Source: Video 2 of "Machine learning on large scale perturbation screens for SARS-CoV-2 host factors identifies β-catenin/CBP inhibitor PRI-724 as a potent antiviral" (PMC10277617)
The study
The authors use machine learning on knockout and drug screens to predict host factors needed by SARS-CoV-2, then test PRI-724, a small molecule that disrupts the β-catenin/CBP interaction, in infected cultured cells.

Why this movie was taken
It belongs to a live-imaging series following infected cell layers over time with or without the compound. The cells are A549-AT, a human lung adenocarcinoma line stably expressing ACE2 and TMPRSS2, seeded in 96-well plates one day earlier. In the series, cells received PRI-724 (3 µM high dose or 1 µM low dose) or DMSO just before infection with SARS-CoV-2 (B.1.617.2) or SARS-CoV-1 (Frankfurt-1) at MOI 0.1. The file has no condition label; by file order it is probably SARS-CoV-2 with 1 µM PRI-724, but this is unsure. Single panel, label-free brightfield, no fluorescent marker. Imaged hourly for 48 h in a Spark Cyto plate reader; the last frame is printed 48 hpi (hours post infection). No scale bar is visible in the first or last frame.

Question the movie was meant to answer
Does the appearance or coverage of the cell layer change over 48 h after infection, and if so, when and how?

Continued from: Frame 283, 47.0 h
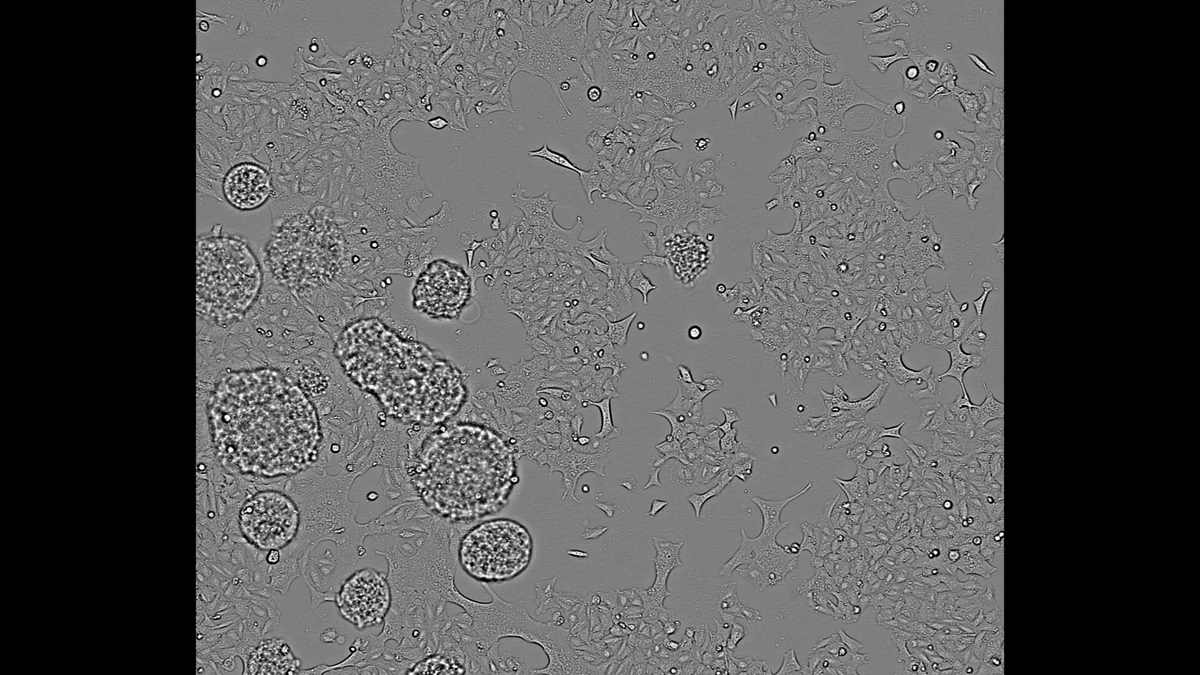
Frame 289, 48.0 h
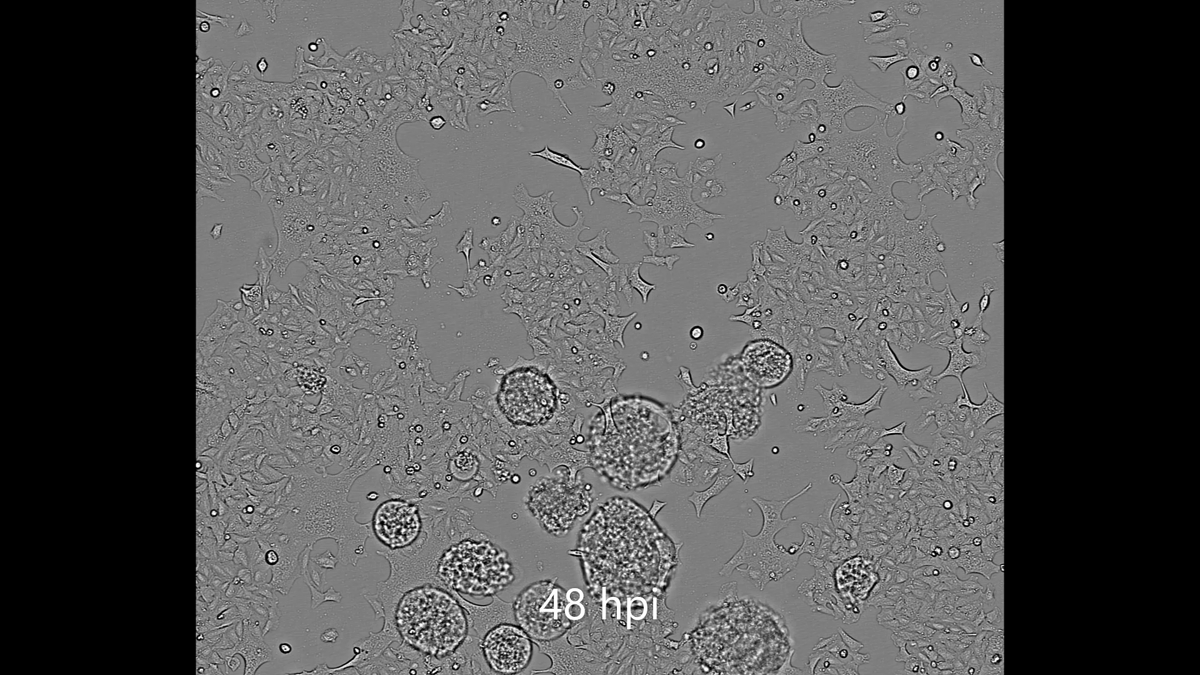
The attached layer itself changes little in the last hour; what moves is the detached syncytia, now carried from the left toward the lower centre. They uncover persisting unfused cells beside open plastic on the left. One small body holds its granular contents packed inside a clear dome, again consistent with late swelling, and a ragged lobed mass may be losing integrity, though rupture is still not seen.

The upper-left syncytium keeps its edge, and the visible part of the lower-centre one still grips. The bright spindle has not moved, so it probably retains more adhesion than I suggested. Drifters cover the central island and the fused-looking finger, so their final state is unclear.

Over 48 h, the layer stayed intact until fusion at about 13 h, collapsed focally from about 24 h, then shed syncytia; survivors crept part-way into some gaps, and many of them fused in turn. About a quarter of the attached layer's visible area is now bare. Sister wells end anywhere from almost unbroken to largely stripped, so this outcome is intermediate, but because no well is labelled it cannot be credited to PRI-724.

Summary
SARS-CoV-2 or SARS-CoV-1, whichever was used, probably damages this A549-AT layer mainly by fusing its cells. Newly made spike on an infected cell would bind ACE2 on neighbours, TMPRSS2 would trigger fusion, and each syncytium could then recruit the cells it touches. No spike or nuclear label confirms this.

Until about 13 h the sheet stayed confluent, with rounded cell pairs suggesting continued division. Flat, borderless patches holding clustered nucleus-like bodies then opened at several sites and merged by 21 to 24 h. From 23 to 24 h, syncytia that had stayed spread for hours contracted into dense masses, often within about an hour, probably as actomyosin tension overcame adhesion. Many detached one to several hours later, leaving bare plastic and drifting as floating bodies. Collapse was asynchronous: the central fields failed only at 38 to 39 h. A first clear dome on a floating body appeared at 37 h and more followed from 40 h, suggesting late swelling. Survivors crept into some gaps, covering nearly half of the first one by 35 h, but many at the margins fused in turn, so a second set of flat syncytia edged the gaps by 44 h. At 48 h many unfused cells and these syncytia remained beside open gaps.

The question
Yes, the layer changed in both appearance and coverage, and the movie shows the timing and manner clearly. Appearance changed first, with fusion from about 13 to 18 h. Coverage fell focally from about 24 h: the 0 h sheet is nearly unbroken, the 28 h frame shows contracted syncytia beside bare plastic, and bare plastic makes up about 6% of the area not hidden by bodies at 30 h, 15% at 38 h and 24% at 48 h. Floating bodies hide parts of the layer, so coverage should be scored from the attached cells.

The movie answers only partly in the wider sense. Its condition is uncertain and no sister well is labelled. Among the first three videos, Video 1 stays almost unbroken to 48 h, this one is intermediate, and Video 3 is already retracting widely by 24 h and about half bare at 48 h. That order would fit high dose, low dose and DMSO, and so a dose-dependent delay by PRI-724, but only if the file order is what it seems; one field per well is also thin evidence.

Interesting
First, syncytia stay flat for hours and then retract abruptly, sometimes in neighbouring pairs (38 to 39 h). This could mean an adhesion threshold, or cytoplasm shared between foci. The abruptness is clear at hourly sampling; the cause is a guess. Faster imaging with labelled actin and paxillin, plus blebbistatin or ROCK inhibition, would test it.

Second, unfused cells persist beside syncytia and gaps to 48 h, including a small central island seen through 47 h, while others at the gap margins fuse late. The late fusion suggests delayed infection for some; the rest may have low ACE2 or TMPRSS2, be protected by interferon, or be infected but poorly fusing. Their survival is clear; the reason is unknown. Staining for spike, nucleocapsid, ACE2 and an interferon-stimulated protein would separate these.

Third, many detached syncytia keep firm outlines, while some form clear domes (37, 40 to 42, 46 and 48 h). Spike-driven syncytia in other cells bubble and rupture by gasdermin-E pyroptosis (PMC8384103), which might apply here, yet intact ones could stay alive for hours and carry infection elsewhere. I am moderately sure of swelling, unsure of viability. Propidium iodide, a caspase reporter and gasdermin-E cleavage would test this.

